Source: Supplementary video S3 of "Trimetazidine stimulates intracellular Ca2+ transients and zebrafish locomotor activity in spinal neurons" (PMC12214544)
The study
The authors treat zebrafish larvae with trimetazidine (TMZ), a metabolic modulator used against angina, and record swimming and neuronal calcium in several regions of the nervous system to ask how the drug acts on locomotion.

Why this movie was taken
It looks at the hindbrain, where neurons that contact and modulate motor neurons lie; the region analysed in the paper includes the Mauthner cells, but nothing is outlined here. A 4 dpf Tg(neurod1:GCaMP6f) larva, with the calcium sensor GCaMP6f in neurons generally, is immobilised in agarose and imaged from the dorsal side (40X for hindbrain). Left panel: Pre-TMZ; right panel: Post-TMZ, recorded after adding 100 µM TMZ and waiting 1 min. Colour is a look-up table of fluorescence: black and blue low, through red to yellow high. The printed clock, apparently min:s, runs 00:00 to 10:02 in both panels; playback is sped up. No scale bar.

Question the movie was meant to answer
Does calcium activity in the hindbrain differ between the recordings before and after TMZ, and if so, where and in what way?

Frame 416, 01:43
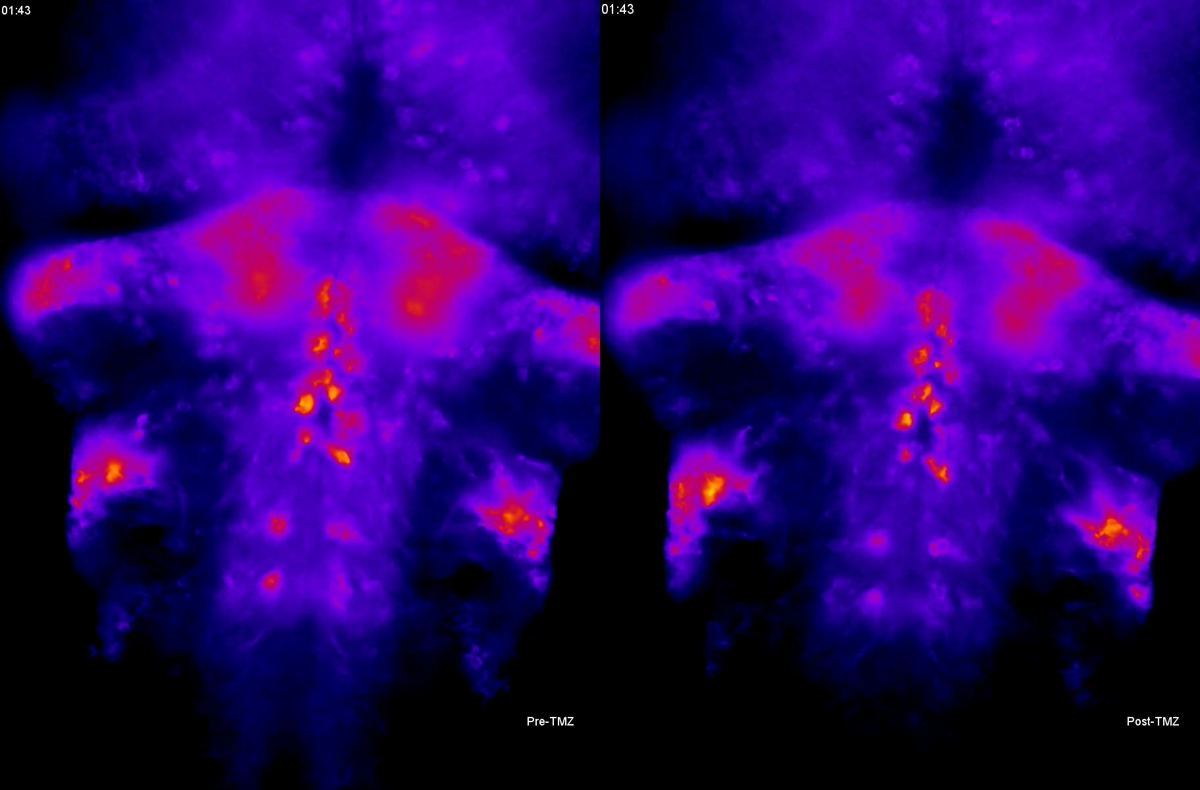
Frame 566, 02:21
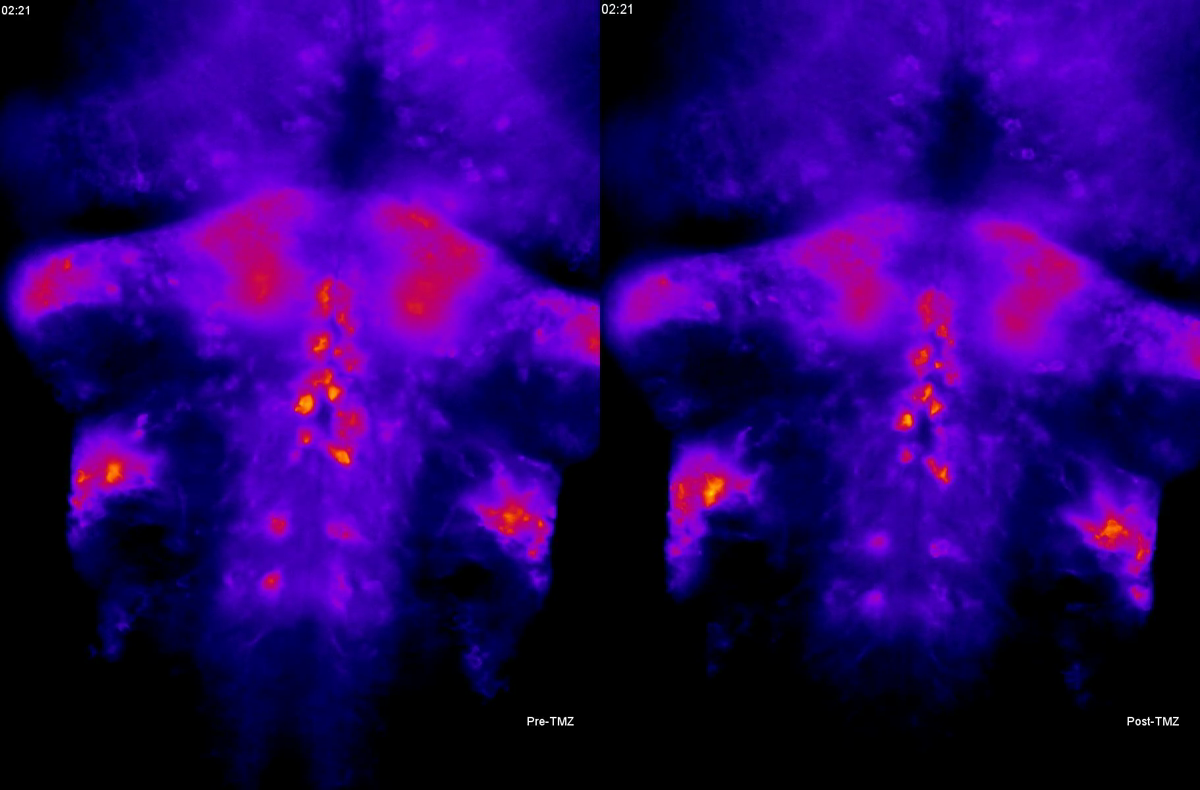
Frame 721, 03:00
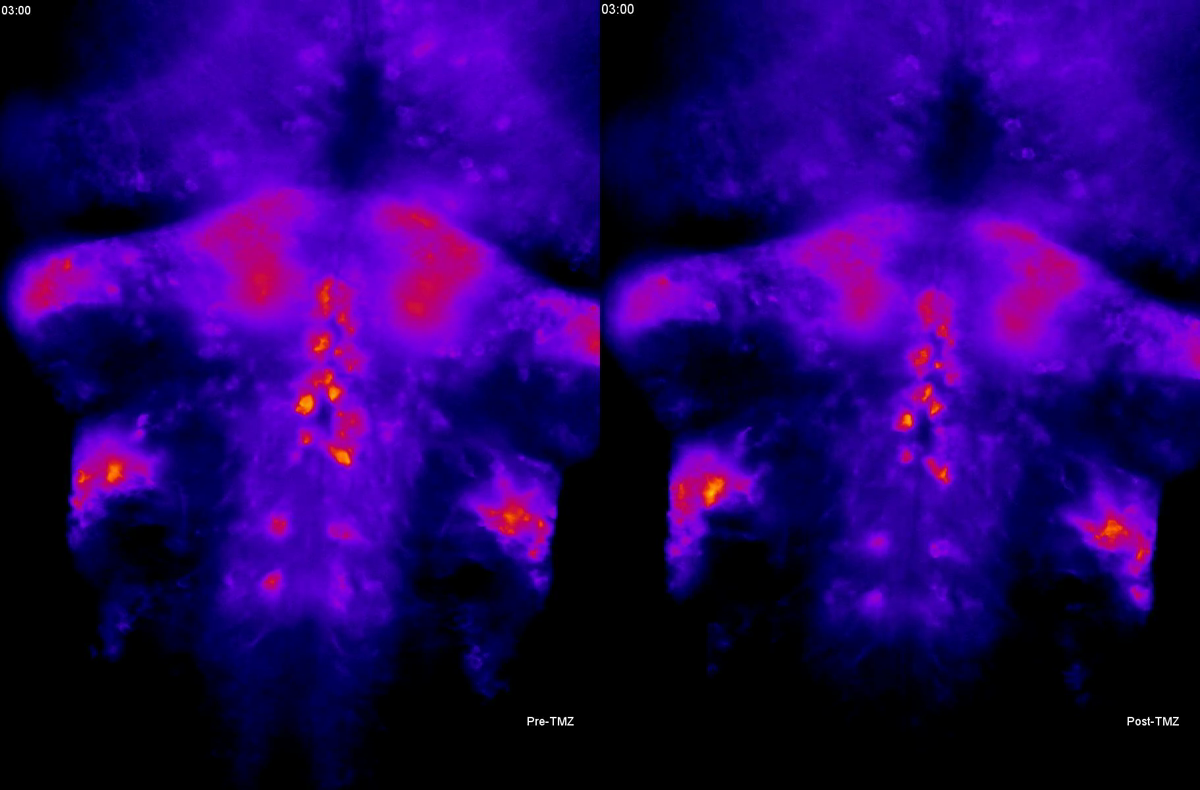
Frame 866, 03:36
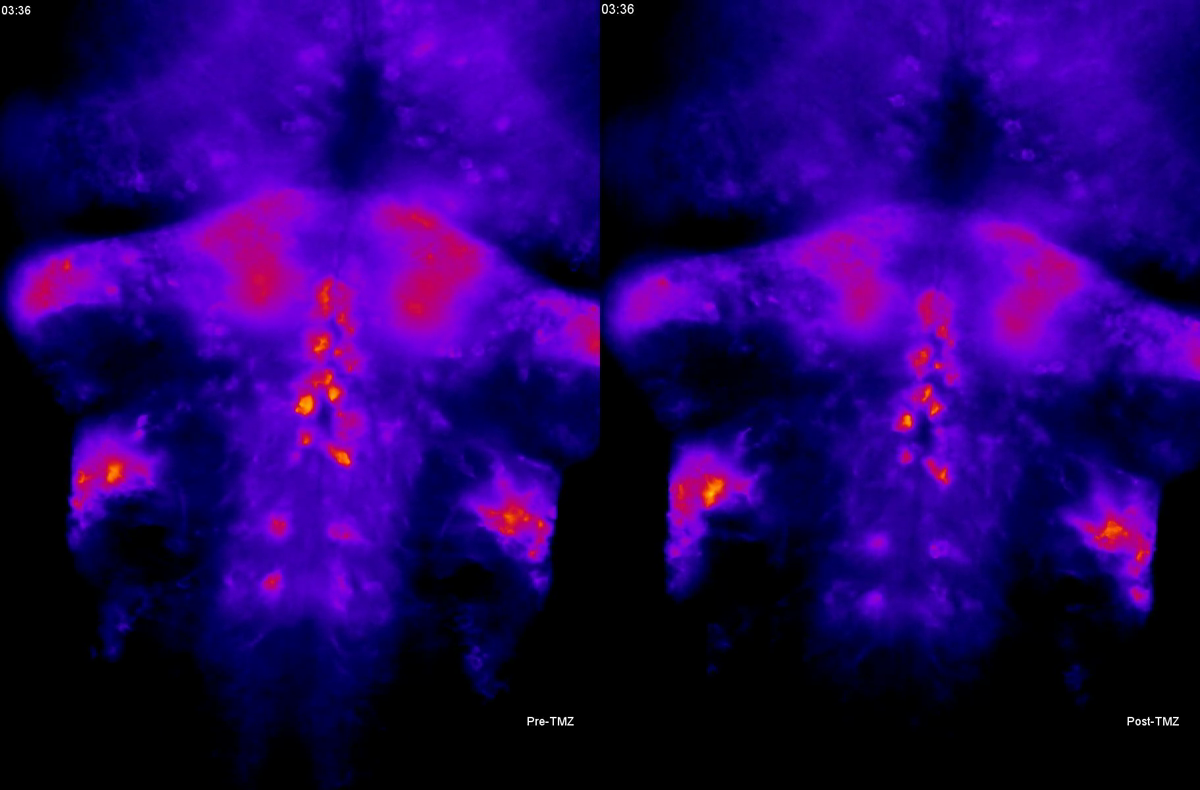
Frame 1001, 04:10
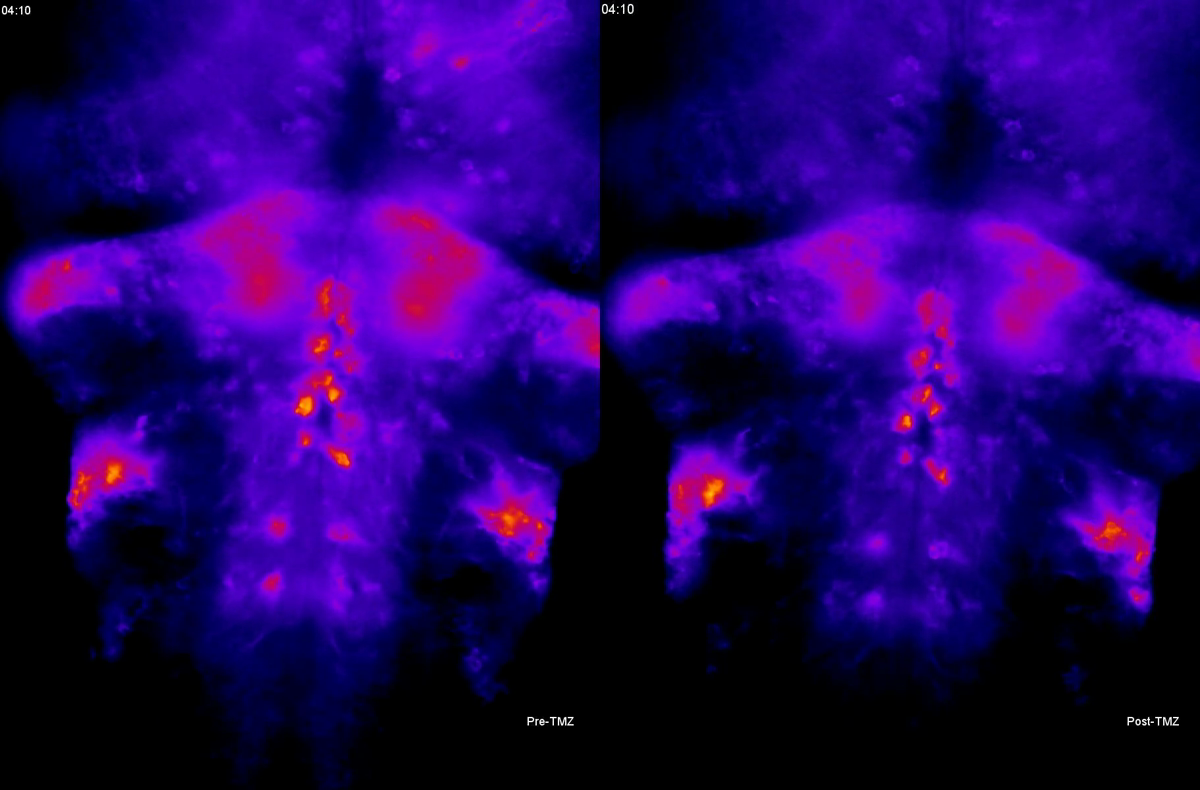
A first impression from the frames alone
One-sided midline cluster enters plateaus lasting tens of seconds, independent of bouts. Seen: a patch beside the back of the midline row is brighter around 02:17-03:00 and 04:35-04:48, and dimmer between. The notes also record a brief rise near 01:32 and another at 05:35-05:42. The adjacent bright cells hold nearly steady, and no equivalent patch lights on the other side. The 02:26 bout falls during one rise without resetting it. Established: hindbrain circuits can hold persistent or slowly alternating activity, for example for gaze or turning bias. Inference: the cluster may be a slow state-setting or persistent-firing group. No clear post-drug counterpart was noted.

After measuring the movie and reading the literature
One-sided glow mostly follows a left-right brain rhythm
In one young zebrafish, a small patch just right of the hindbrain midline brightened strongly three times before the drug, twice together with a group farther right and against a group on the left, which resembles the known left-right switching circuit, but the third time it did not, and the patch went quiet before any drug was added.

First, the limits. This is one fish with three large rises. No eye, tail, atlas or depth data exist, so which circuit this is, and what it does, is untested. One of the three rises does not fit my reading.

The glow itself is real. Three spots just right of the midline groove change far more than ordinary hindbrain tissue (slow SD 0.117 against 0.018). The brightest spot rises 61%, 47% and 23%, peaking at 165, 272 and 340 s, over 2% noise. Two rises last tens of seconds; the third lasts about 5 s. Nearby bright cells not touching the patch stay nearly level. Shifting the picture by 1 pixel or blurring it changes the patch by less than 4%, while real slow drift was at most 0.3 pixel.

The reader thought the patch stood alone. Its immediate mirror sites do little, but farther out, behind the cerebellum, a left and a right spot alternate (r -0.85; -0.76 after removing motion). The patch leans with the right one. It brightened in 5 of 6 right states and 1 of 5 left states. Two of the three large rises lie wholly in right states; the third lies in a left state. With both large rises removed, the patch still correlates with the right spot, but less (0.37). Six of 126 other sites follow the alternation as closely, so the tie is not special to the patch.

A circuit of this kind is known. In larvae held in agar, a population in rhombomeres 2-3 switches between sides (PMC5608914), with medial and lateral clusters on each side (PMC4841782). I give 0.75 that the patch is coupled to an alternating network and 0.6 that the network is this one. The alternation here is slower than the published 20 s; speed depends on temperature and varies between fish (PMC10171858).

The drug cannot be credited with the quiet Post panel: the patch went flat near 362 s of the Pre recording, at a small step in position and brightness, while a faint lateral alternation went on. Nor is independence from swim bouts shown.

The paper reports none of this. It averages one region spanning both sides and counts events of seconds. The whole-brain movie shows no clear pair. What remains is a probable sighting, in one fish at 4 dpf, of a known kind of rhythm with a loosely coupled, apparently one-sided medial part.

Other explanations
1. Motion, roll or focus, about 0.07. For: right-minus-left signal correlates about 0.4 with sub-pixel drift. Against: drift 0.3 px or less, simulations give under 4%, correlations survive motion regression, two far-lateral spots on opposite sides rise together, +0.68. Movement in depth is untested.
2. Separate one-sided group with only loose or chance coupling (the reader's view), about 0.2. For: third rise in a left state; few independent cycles; 4.8% of control sites match. Against: 5 of 6 against 1 of 5 episodes, leave-out correlations.
3. Oculomotor integrator or other gaze-holding cells: about 0.1 (overlaps in function with the oscillator). Position seems too far forward; no eye data.
4. Glial, unhealthy-cell or light-evoked slow calcium, about 0.05. For: slow, fades under continuous light. Against: opposite behaviour on the two sides.
5. Drug silenced it: not supported. The patch was flat for the last 4 min of Pre. A step in position and brightness near 362 s also leaves loss of focus possible as the reason it went flat.

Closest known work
Nearest: PMC5608914 (opened by passages). Self-oscillating population in rhombomeres 2-3, four bilaterally symmetric stripes, sustained antiphase in agar with eyes fixed, period about 20 s. Same: antiphase, layout, agar. Differs: here slower, irregular, medial part seen on one side only, fades.
PMC4841782 (opened by passages): ARTR medial and lateral clusters active for same-side turns. Same layout; no turn data here.
PMC10171858 (opened by passages): ARTR switching slows in colder water and varies between fish; 5-7 dpf. Imaging temperature here is not stated.
PMC12803470: found, not opened.
Left as new: only the sighting at 4 dpf in neurod1:GCaMP6f and the lopsided medial part, n = 1 fish. I did not establish that 4 dpf is earlier than all published work.

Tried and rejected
- Sideways shift or blur as cause: rejected; depth untested.
- Independence from bouts: not established. Patch went from 61.7 to 73.4 around the 331 s bout and 83.3 to 73.4 around 290 s; switch-to-bout distance 8.8 against 10.4 s by chance, p 0.16, 15 switches and 12 bouts, a weak test.
- Antiphase with immediate mirror cells (7 sites): not convincing, r with patch -0.41 to +0.19, r with left -0.43 to +0.44, slow SD 0.012-0.049.
- Every large rise belongs to a right state: rejected, 2 of 3.
- Patch uniquely tied to the alternation: rejected, 6 of 126 control sites tie as strongly.
- Patch coupling after 362 s: absent (with right -0.20, p 0.58; with left -0.12, p 0.72).
- Post: no L-R antiphase (r 0.08 and 0.17), not attributable to the drug.
- Repeat in whole-brain movie: none clear.

